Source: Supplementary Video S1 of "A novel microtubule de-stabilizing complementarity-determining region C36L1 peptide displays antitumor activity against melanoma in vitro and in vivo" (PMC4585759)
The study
The authors take C36L1, a synthetic 17-amino-acid peptide copied from the light-chain CDR1 (an antigen-binding loop) of a human antibody fragment, and study what it does to melanoma cells in culture and to melanoma grafted in mice.

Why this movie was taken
It is the general time-lapse view of cultured B16F10-Nex2 mouse melanoma cells, normally adherent and spindle-shaped or stellate, with the peptide. Left panel: C36L1; right panel: control (the exact control is not stated for this movie). The dose is given as 2 nmol per 1,000 cells in one place and 5 nmol in another. The images are greyscale transmitted light with no fluorescent marker. Red and green arrows are the authors' annotations, keyed below the panels as "Cytotoxic" and "Cytostatic"; they are not signal. A printed clock counts hours with a decimal comma (24,316 is about 24.3 h). The movie opens on a fade-in from black. No scale bar or frame interval is given.

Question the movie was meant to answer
How do the number, shape and behaviour of the cells change over time with the peptide, compared with the control?

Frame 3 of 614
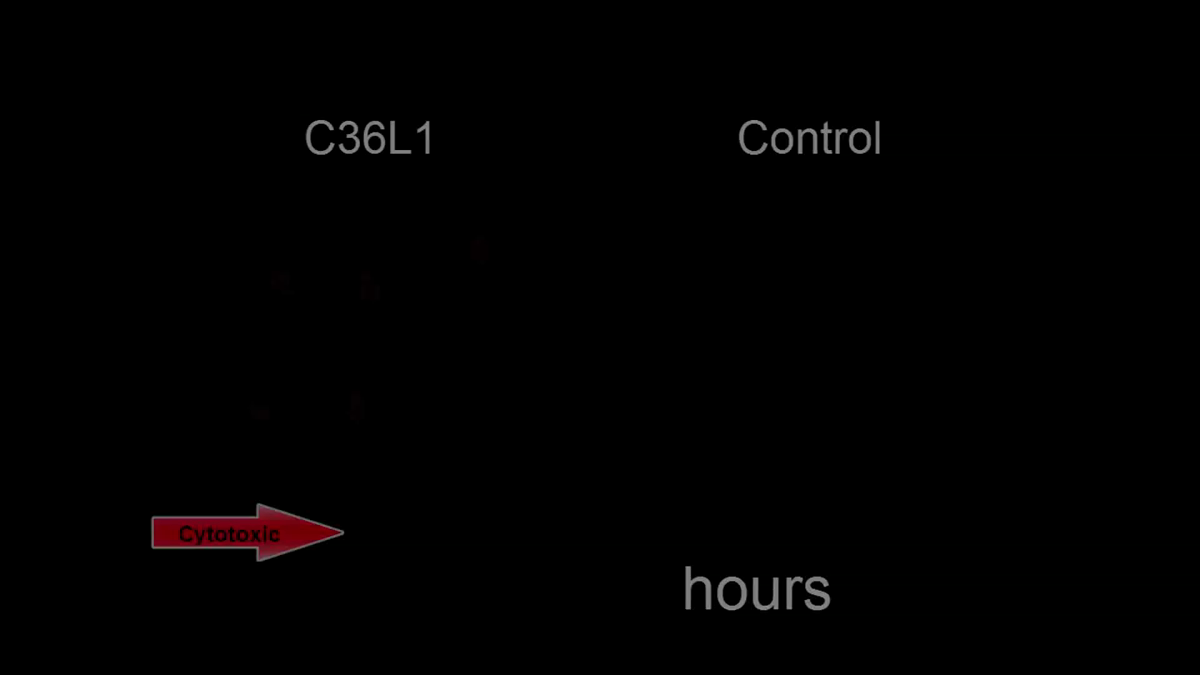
B16F10-Nex2 melanoma cells grow attached to the culture surface, where integrin-based adhesions anchor a contractile actin cortex and microtubules help hold out their long processes. Healthy cells of this kind crawl by extending and retracting these processes, then round up for mitosis, divide and spread again. In other work B16 lines typically double in somewhat less than a day, so a recording of a day or more should cover at least one round of division and let an untreated population visibly expand.

The experiment asks what C36L1 does to that cycle. A cytotoxic peptide would kill cells, which should shrink, bleb, swell or break up. A cytostatic one would leave them alive but not multiplying. Both lower the final cell count, so only following individual cells separates them. Rounding alone is ambiguous, since mitosis, detachment and early death all produce it in transmitted light.

The cells' state cannot be read yet: both panels are still black in the fade-in, and the clock shows no number. The "Cytotoxic" key in the peptide panel is the authors' interpretation, not evidence of death. Starting density, spreading and time since the peptide was added all remain unknown until cells appear.

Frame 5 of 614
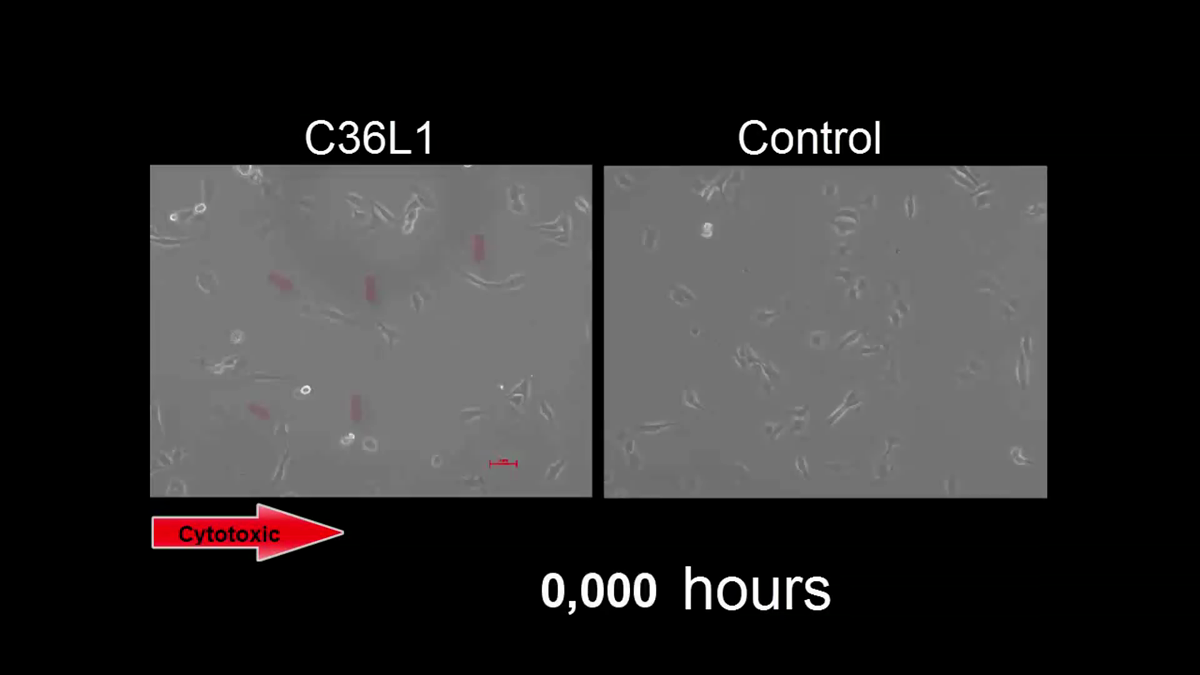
At clock zero both B16F10-Nex2 populations are mostly alive-looking and attached. Most cells are flattened into spindles or few-armed stars with low contrast at their edges, so adhesions and cytoskeleton are holding them spread. Each field holds a few dozen cells with wide bare gaps, so crowding should not limit division or crawling in either one. Some cells lie in close pairs, perhaps recent sisters.

A minority are round and bright because they stand taller and refract more light: several in the peptide field, including one beside a small bright body, and a compact doublet in the control. These could be mitotic, poorly attached or dying, and a still cannot separate them. The peptide field seems to start with slightly more, so that difference is baseline unless C36L1 was added well before the clock started. The faint arrows mark cells the authors selected; most of those sites do not yet show obvious death.

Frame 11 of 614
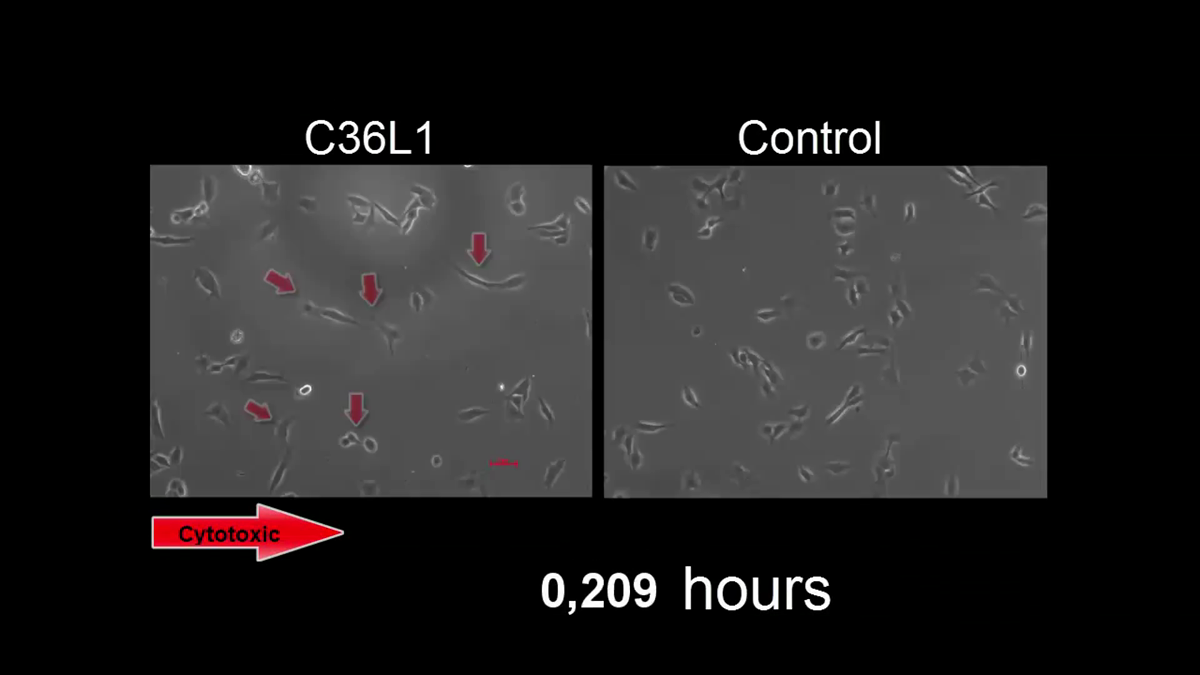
Cells in both fields appear to be passing through the end of division, so C36L1 has not visibly stopped the cycle in the first 12 minutes or so. In the control, the compact bright doublet dims and opens into two flatter neighbours. This favours sister cells leaving mitosis, probably as cortical tension relaxes and integrin adhesions regrow. Near the control's far edge, a spread cell seems to be replaced by a small, bright round one, which may be entering mitosis; detachment is also possible.

In the peptide field, the arrowed bright cell with its small bright neighbour likewise loses brightness and becomes a darker-centred pair, more like recent sisters than a cell breaking up. The bright oval cell nearby stays bright and rounded, so the dimming is not just the fade-in, although that does sharpen the contrast of every cell. The other arrowed cells remain spread, with no visible blebbing or lysis, so cytotoxicity is not yet apparent.

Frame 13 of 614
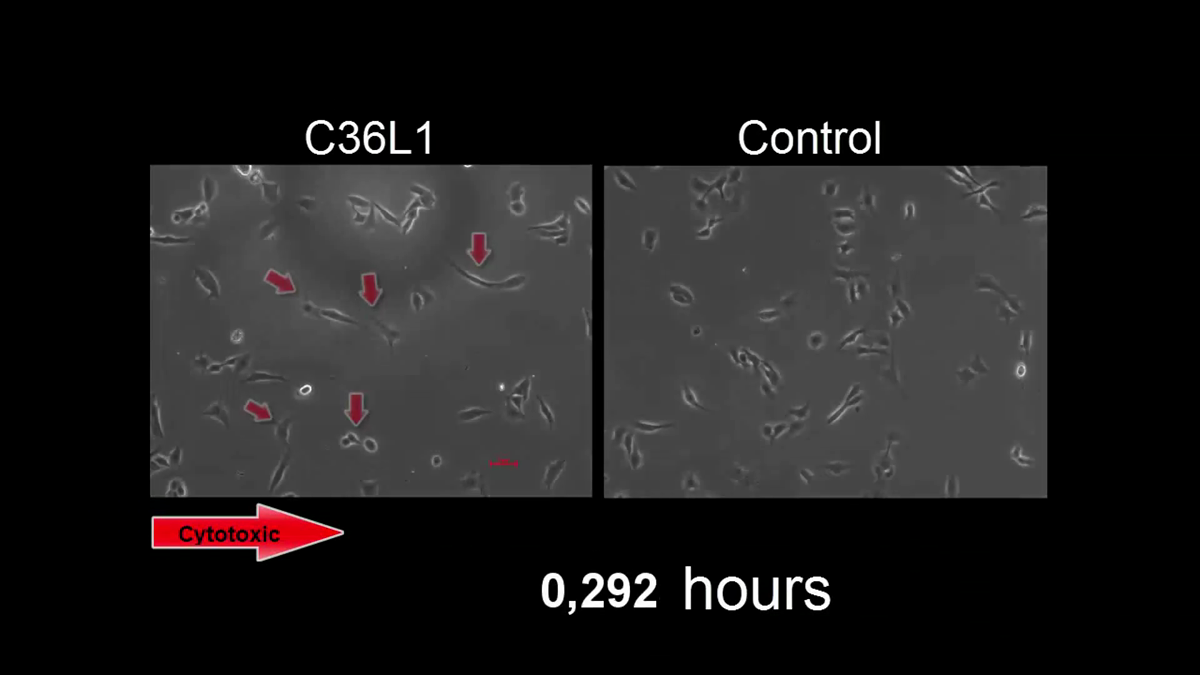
Both populations stay mostly attached, and over these five minutes the cells make only small shape adjustments. In the peptide field, the arrowed star-shaped cell reaches toward the tail of the neighbouring spindle and narrows the gap between them. In the control, one oval cell draws out into a more tapered shape. Changes this fast probably come from local actin protrusion and contraction acting on existing adhesions, so the exposed cells can still remodel their edges.

The small bright round cell near the control's far edge becomes slightly dimmer and longer. That could be mitotic elongation or a loosely held cell tilting, and no two daughters are resolved yet. The arrowed peptide pair stays rounded but intact, and the bright oval cell beside it is unchanged. No arrowed cell visibly blebs or lyses, so there is still no clear difference attributable to C36L1.

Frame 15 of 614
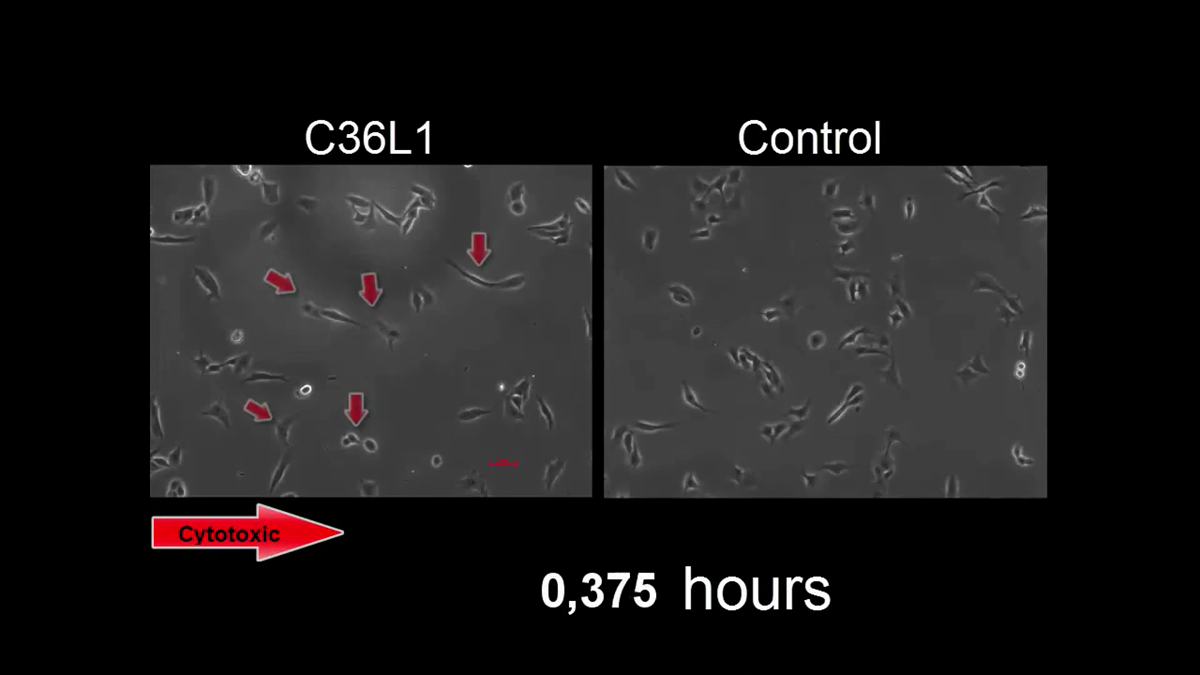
A control cell is completing division. The bright round cell near the control's far edge, slightly elongated five minutes ago, has become two small, equally bright bodies pressed end to end. That fits cytokinesis, in which an actomyosin ring pinches the cell between its separated chromosome sets, though the ring and chromosomes are not visible here. Two even, smooth halves argue against loose attachment or fragmentation. A flattened spindle lay at this site at clock zero, so the cell has gone from spread to cleaving in under 0.4 h. Mammalian mitosis usually takes longer than that, so either this cell is quick or the printed clock understates the time that passed.

In the peptide field, the bright oval cell has not divided, but five minutes is too short to call it arrested. The arrowed star-shaped cell lengthens a process slightly around a more compact body, so it is still remodelling its edge. The arrowed pair stays intact, and no arrowed cell visibly blebs or lyses. One control division does not show that C36L1 blocks proliferation.

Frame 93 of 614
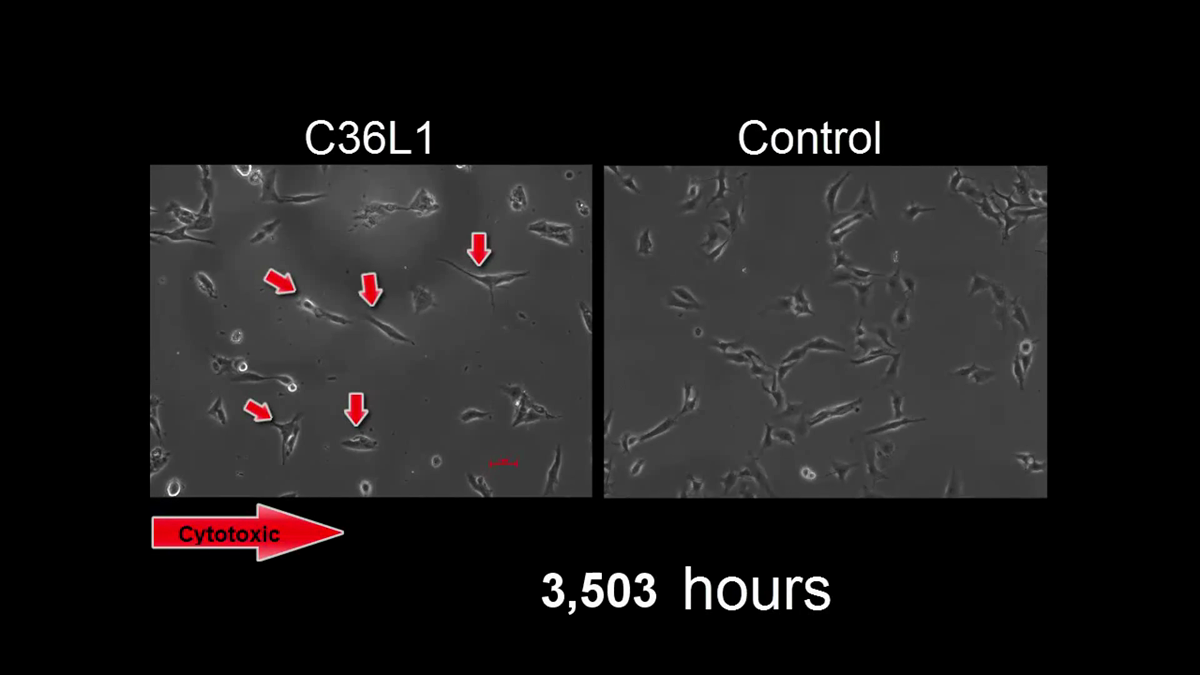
C36L1-treated cells still divide at first, then some begin to fail. Beside the leftmost arrow, a spindle-shaped cell rounds up and splits into two bodies at about 1.0–1.1 h, and a cell in the upper-left chain does the same. The first pair of daughters draws apart but stays joined by a thin thread until about 2 h, probably a late midbody bridge. So the peptide has not blocked mitosis or cytokinesis in every cell.

Near the top of the field, a smoothly spread cluster turns beaded and granular after about 2 h, and by about 3 h one end has collapsed into ragged fragments along retracted processes. Probably the cortex contracts and blebs as adhesions fail, though apoptosis and other deaths look alike here. The cell at the leftmost arrow develops a bright, rounded end by 3.5 h, so cells respond asynchronously. The arrowed bright pair flattens into one spindle-shaped outline, as sisters respreading together might, although its interior grows grainy. The bright oval cell shrinks against a neighbour's tip, making normal mitosis unlikely.

Control cells stay smooth-edged, crawl into elongated chains and divide repeatedly; rounding to cleavage takes only about 12–20 minutes by the clock. Peptide-treated cells mostly stay near where they started, suggesting reduced motility.

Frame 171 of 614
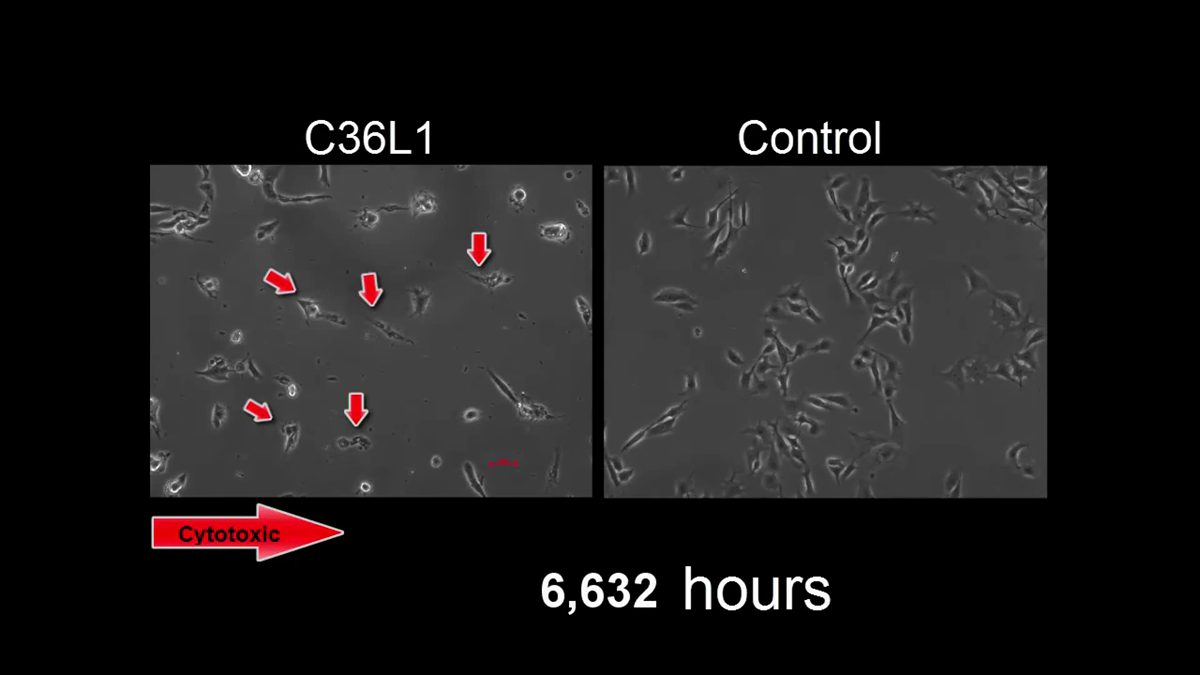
The arrowed C36L1-treated cells now lose their spread form, extending the injury seen earlier in the upper cluster. The lowest one fails in two halves: one end is beaded by about 4.1 h, while the other stays smooth until about 5 h, then rounds and collapses by 5.6 h. That fits two joined cells dying separately, and any respreading of that pair was brief. One daughter of the division beside the leftmost arrow becomes vacuolated and granular by about 4.3 h, so completing mitosis did not protect it. The upper-right cell pulls in its long processes at about 5 h, and the central spindle thins and turns granular. Probably adhesions and microtubule support fail while the cortex contracts. Depolymerised microtubules are reported for this peptide (PMC6355703), but nothing here reports them. The outlines cannot separate apoptosis from other deaths.

The response remains uneven. Left of centre, a treated spindle rounds at about 4.7 h and becomes two bodies by 5 h; the smaller daughter separates and becomes a new smooth spindle. Near the lower right, a long smooth spindle extends from a clump of cells.

Control cells keep crawling, exchanging neighbours and dividing. Two adjacent bright doublets at 5.6 h have flattened into the surrounding group half an hour later, as daughters do when they respread, and the central groups look more populous.

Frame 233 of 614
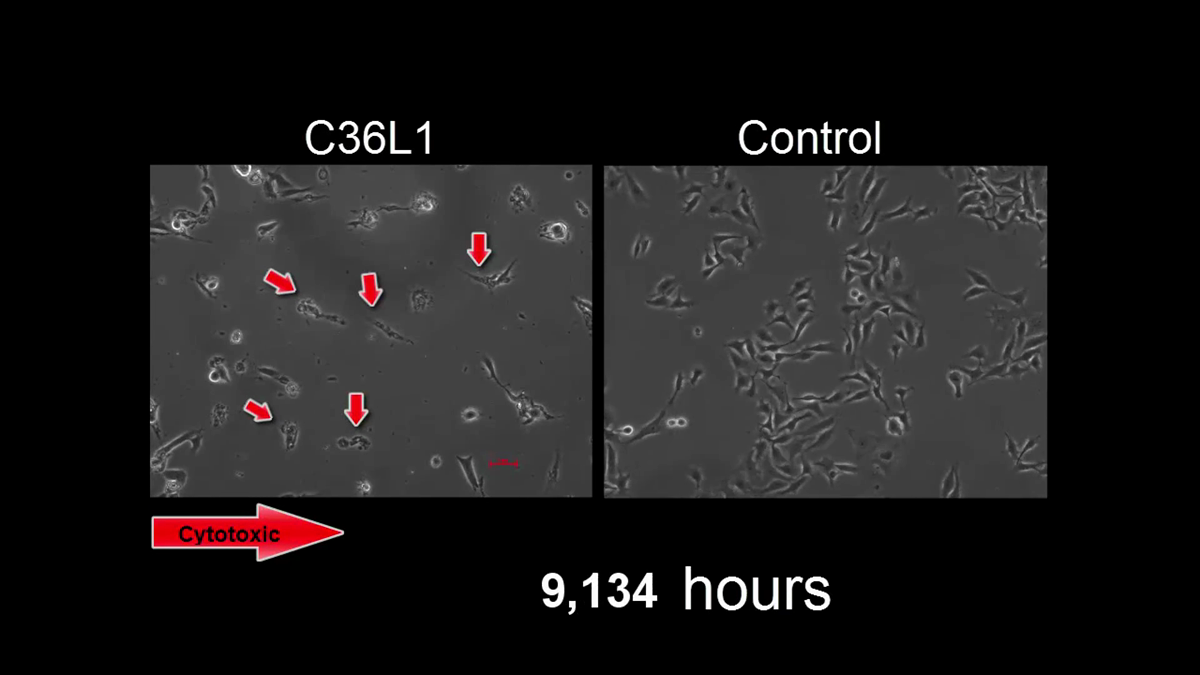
Control cells divide repeatedly, and a few C36L1-treated cells still divide too, but the treated field does not fill. Two treated cells round up almost together at about 7.8–7.9 h. The smooth spindle at the lower-right clump becomes two bodies by 8.2 h, and its daughters crawl apart while tied by a thin thread that persists to the end of the interval. In the clump left of centre, a spread cell rounds and cleaves into two bright lobes by 8.4–8.5 h; one then lengthens while the other stays round. These look like completed cytokinesis, so the peptide has not arrested every cycle. The long-lasting bridge and incomplete respreading could reflect slow late division, but two cells cannot prove a delay.

Elsewhere injury spreads. The lowest two arrowed cells stay as beaded remnants and the leftmost becomes more granular. A bright round cell near the top breaks into a grainy cluster, and a flat cell near the centre becomes granular. Yet the upper-right arrowed cell shows angular processes again, and another near the lower-left edge elongates.

In the control, one cell rounds by 7.8 h, is a pair of small bodies by 8.3 h, and has respread as separate elongated cells by 9.1 h. Other bright doublets come and go, and cells cover roughly 44% of the field, about double the start.

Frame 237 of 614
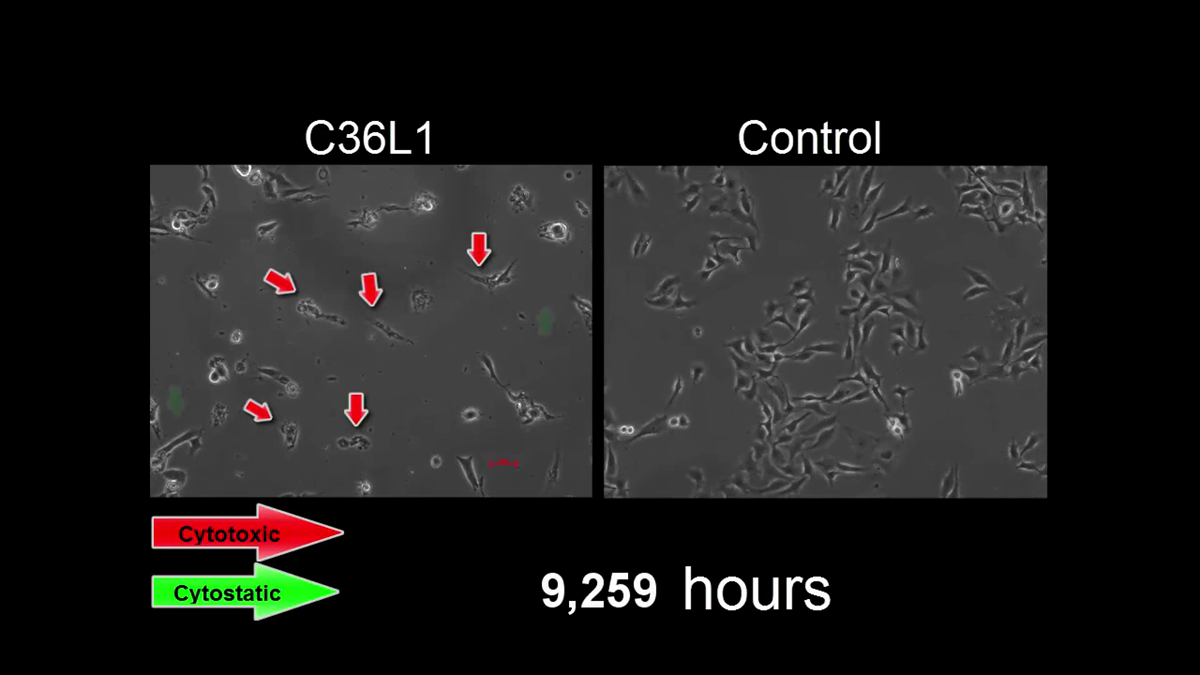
Control cells go on dividing, while the C36L1-treated cells change little. Beside the left-hand control chain, the single bright round cell becomes two small, even bodies, as expected when cytokinesis splits a mitotic cell. The neighbouring doublet dims and broadens at its edges, so those daughters are probably starting to re-adhere. Another bright doublet appears in the right-hand group.

In the peptide field, the two sister cells at the lower right are still tied by a thin thread, so their final separation is not complete about an hour after they cleaved. The sister pair left of centre only shifts shape slightly and stays bright and compact. The beaded remnants keep their outlines, which favours dead or immobile cells over ones remodelling their edges.

The new "Cytostatic" arrows, still fading in, appear to pick out still-spread cells near the lower-left edge and toward the right. Their attachment suggests survival, but seven minutes without division cannot show arrest; that needs many more hours of intact form without daughters.

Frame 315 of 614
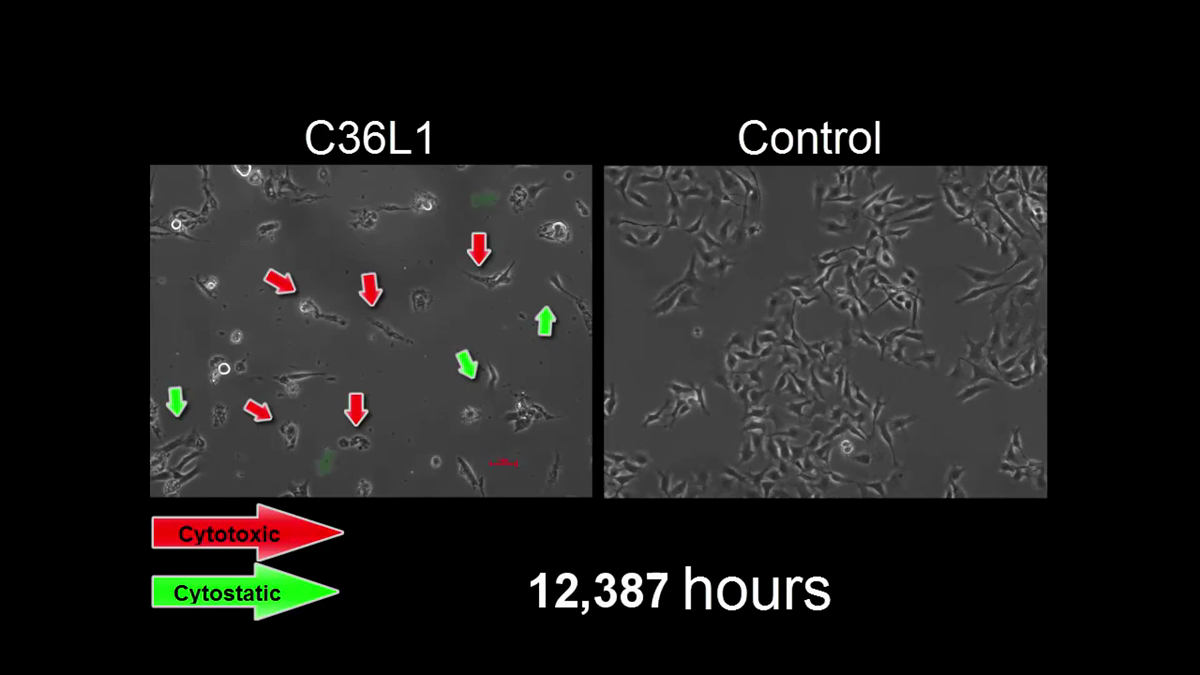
The C36L1-treated population splits further into motile survivors and inert remnants. At the lower right, the thread between the two sister cells breaks at about 9.4–9.5 h. One sister crawls away as a smooth spindle that repeatedly lengthens and shortens, so its actin protrusion and adhesion turnover still work. It carries a "Cytostatic" arrow although it was born from a division only hours earlier, so the label could at most describe what happens next. By 12.4 h it is short and forked, but nothing shows a second division.

The sister pair left of centre diverges: by about 11.3 h one sister is grainy and probably dying, while the other stands as a smooth, bright ring that persists to the end of the interval. Neither re-adheres as control daughters do. A bright oval cell toward the lower right also turns grainy by 12.4 h, so injury is still spreading. Near the lower-left edge, smooth treated cells spread and become more numerous, by entry or division, and a spindle extends near the left-centre. The "Cytotoxic" remnants barely change.

Control cells keep cycling. The left-hand doublets respread by 9.8 h, and a new bright pair there at 11.3 h has flattened half an hour later. Repeated division, perhaps with some immigration, packs the central group more densely.

